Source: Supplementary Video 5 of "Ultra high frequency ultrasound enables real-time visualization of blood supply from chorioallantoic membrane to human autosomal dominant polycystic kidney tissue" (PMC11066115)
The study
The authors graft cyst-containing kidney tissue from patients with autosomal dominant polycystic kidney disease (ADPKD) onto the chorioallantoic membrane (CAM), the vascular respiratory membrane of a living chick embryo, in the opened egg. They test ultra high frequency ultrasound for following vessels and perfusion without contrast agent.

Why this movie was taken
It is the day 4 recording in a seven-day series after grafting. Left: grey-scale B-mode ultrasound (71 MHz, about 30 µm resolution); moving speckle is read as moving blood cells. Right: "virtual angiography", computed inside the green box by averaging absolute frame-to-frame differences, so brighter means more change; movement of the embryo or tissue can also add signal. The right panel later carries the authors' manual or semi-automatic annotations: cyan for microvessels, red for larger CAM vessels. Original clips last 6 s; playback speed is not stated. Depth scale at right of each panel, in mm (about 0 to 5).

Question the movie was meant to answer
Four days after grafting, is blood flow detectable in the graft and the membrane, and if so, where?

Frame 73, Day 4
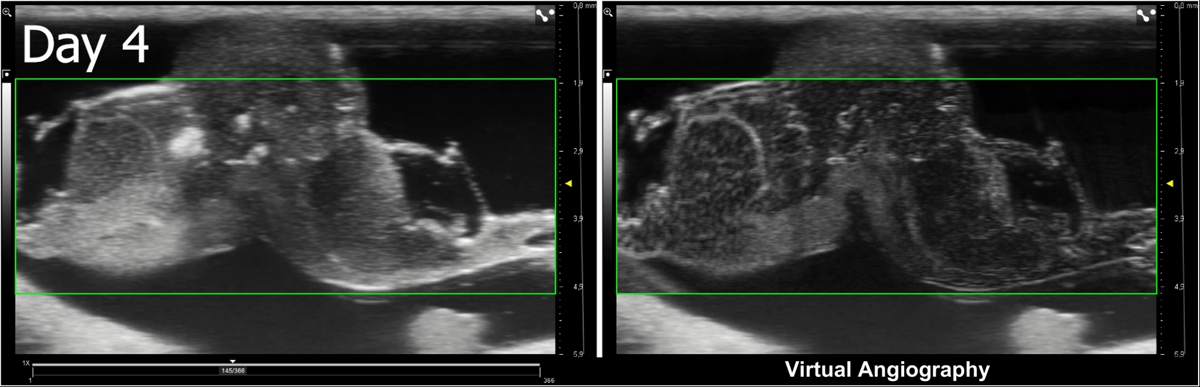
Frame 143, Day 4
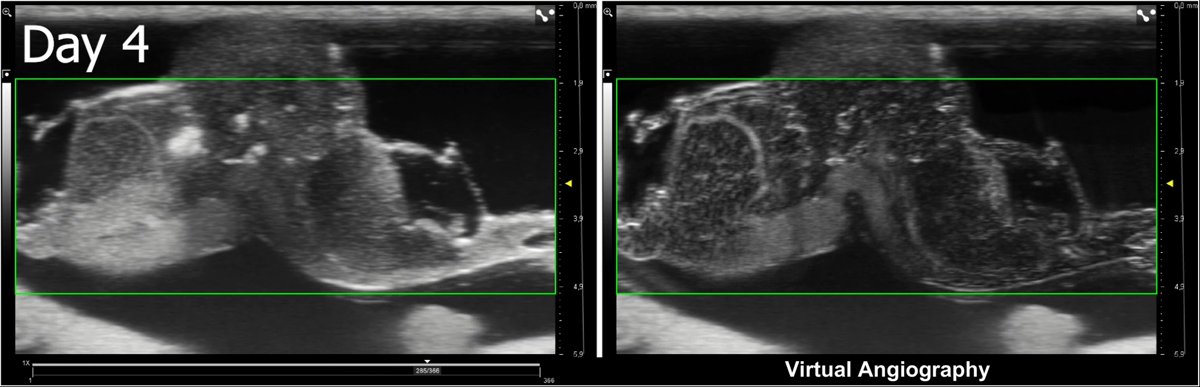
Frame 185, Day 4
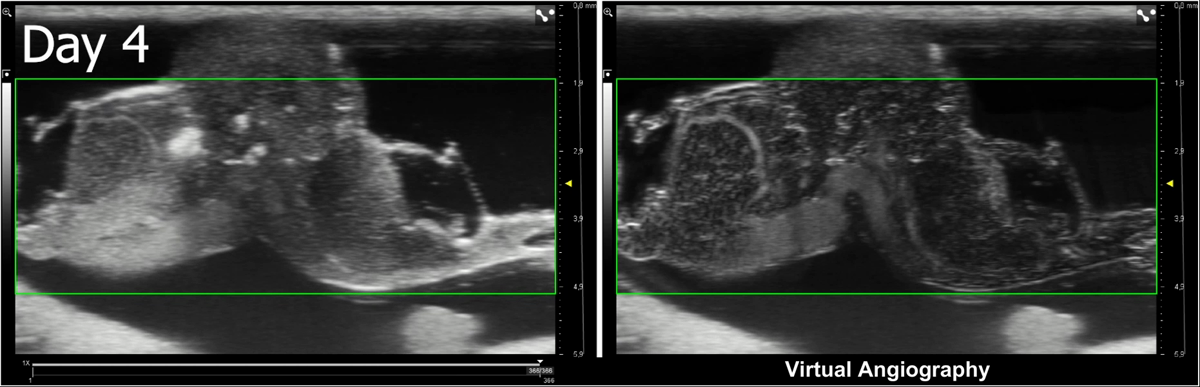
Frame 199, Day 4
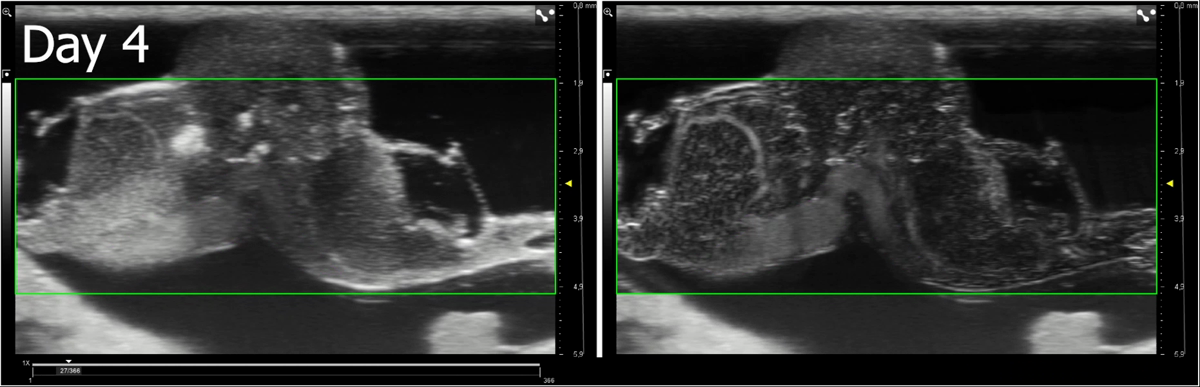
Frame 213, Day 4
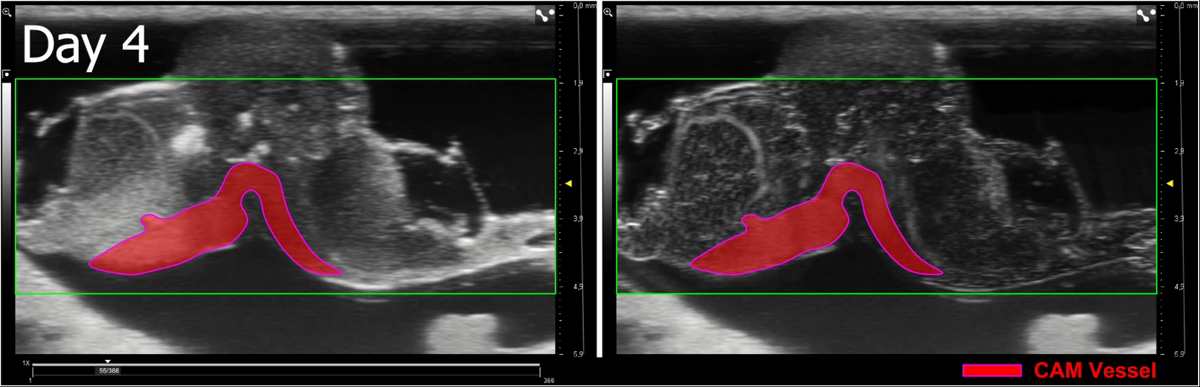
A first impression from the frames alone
Candidate entry site for chick blood where the CAM vessel touches the graft. Seen: a faint smooth difference signal lies outside the authors' CAM vessel outline, at the point where the arch comes closest to human tissue. By the notes' beat-matched comparison, speckle there changes somewhat more than rocking explains, while most of the graft returns almost unchanged. Two short microvessel tracings lie nearby. Inference: a bed of small vessels below the 30 µm resolution, or slow sparse flow, would give haze without a channel. This is the likeliest place for day 4 perfusion to begin. Tissue shearing against the pulsing vessel could look similar.

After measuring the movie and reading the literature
Flow-like flicker where a chick vessel meets graft
In one day 4 recording, one patch about half a millimetre tall at the base of a human kidney graft keeps changing more than tissue rocking seems to explain; moving chick blood is the likeliest cause but was not tested directly, and the authors' own vessel line already ends in the patch.

Limits first. This is one patch in one clip of one egg, boxed after it was seen. No volume scan, Doppler or tracer exists for it, so blood is inferred.

The first reader saw a faint haze where the arched chick vessel comes nearest the human graft and proposed that blood enters there. The haze is real, but over the right shoulder of the arch; tissue directly above the crown is nearly unchanged.

The file holds two encodings of the same raw clip, which gives a noise floor. In the patch they agree at 0.987, yet after motion correction frames at the same heartbeat phase agree only at 0.87. None of 269 overlapping control windows was lower, although the lowest, in darker tissue, reached 0.88. The vessel lumen falls to 0.51-0.58 and the authors' traced microvessels to 0.71-0.83; the patch is at 0.80-0.85 after the first frame.

Shear against the pulsing vessel should be worst when tissue moves fastest. Three of three graft controls behave so (r=0.44 to 0.79); the patch (r=0.09) and the lumen (r=0.06) do not. A small recovery at whole beats shows that motion contributes something. Other strips beside the vessel also change, mostly where the authors drew microvessels. A thick ultrasound slice catching the main vessel out of plane is not excluded, because patch and lumen join in the map.

Two of five other clips show similar change at the junction: day 5, measured, with 90% of the region within 6 px of the authors' tracing, and day 6, by map. On day 5 the motion test did not discriminate, and the upper part rose somewhat with speed. Days 1 and 3 show no such haze, though one unexamined day 1 graft spot falls to 0.80; day 7 moves too much.

The finding is less new than it looked. The authors' long day 4 microvessel line ends inside the patch, and 64% of patch pixels are within 6 px of it (Fig 3). Tracings are centre lines by design. The paper says generally that CAM microvessels penetrate the graft, and reports anastomosis by 12 h in other samples. So the patch fits a supply site, but 'where day 4 perfusion begins' is unsupported: traced vessels reach the graft in the day 1 and day 3 clips. Flow direction and tissue identity were not tested.

What is left as new is small: a motion-controlled check that one annotated vessel end shows flow-like change, over an area wider than the line.

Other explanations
1. The main CAM vessel itself, outlined too tightly or curving through the slice thickness, about 18%. For: patch and lumen join in the NCC map at 0.88 and above; the slice is thick (established knowledge). Against: it extends about 0.5 mm upward, and on day 5 a narrow column reaches into the dome. Needs a volume scan; not excluded.

2. Tissue shear or out-of-plane rocking against the pulsing vessel, about 8%. For: next to a pulsing vessel; residual recovers slightly at whole beats; day 5 upper patch r=0.34. Against: day 4 residual independent of speed (r=0.09) while 3 of 3 graft controls follow it; tissue above the crown, equally close to the vessel, is stable at 0.98-0.99. Speed was measured in-plane only.

3. Electronic or codec noise, about 4%. For: empty fluid and dark tissue also lower NCC. Against: the two encodings agree at 0.987 in the patch; at similar grey level (69 against 62-70) its residual is about twice that of graft; the darker right hillock has a smaller residual.

4. Separate claim, that perfusion BEGINS here on day 4: not supported. The paper reports chick red cells in grafts at 12 h in other samples, and traced microvessels reach the graft in the day 1 and day 3 clips.

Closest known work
Nearest: PMC11066115 (source, opened). Same site, partly traced on day 4 and clearly on day 5; it gives no haze, motion test or phase-matched measure. Left as new: only the motion-controlled check at this one site, and that the changing area is wider than the drawn line.

PMC10000919 (uveal melanoma patient grafts on CAM; opened as passages): vessels inside and along the tumour base by Vevo 3100 colour Doppler, examined on ED18; states chick vascularization within 2-5 days of inoculation. Different tissue, time and method.

PMC9277080 (kidney explants on CAM; opened as passages): host blood flow shown with injected label after 3 additional days; no ultrasound in the passages read.

PMC7509671 (ultrasound speckle decorrelation velocimetry in rodent brain): abstract opening only; same physical principle.

Kunzi-Rapp et al. (skin on CAM, anastomosis at 2-3 days): known only through the source's Discussion, not opened.

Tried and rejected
Raw difference brightness rejected as a test: moving bright reflectors give it too. Literal 'just above the crown' rejected: stable there. Integer-pixel NCC replaced by half-pixel and local-warp versions. Band along the whole outline: low values also at x 180-209 and 290-309, where cyan lines run, so low NCC beside the vessel is not unique to the patch. Speed of the flow: not measurable, since the lumen is already nearly fully decorrelated at one frame. Day 5 motion test: did not discriminate, so it is not used as support. Day 7 map unusable because of bulk motion. Not run: numeric box for day 3 and day 6, the day 1 low spot, Videos 1 and 3.

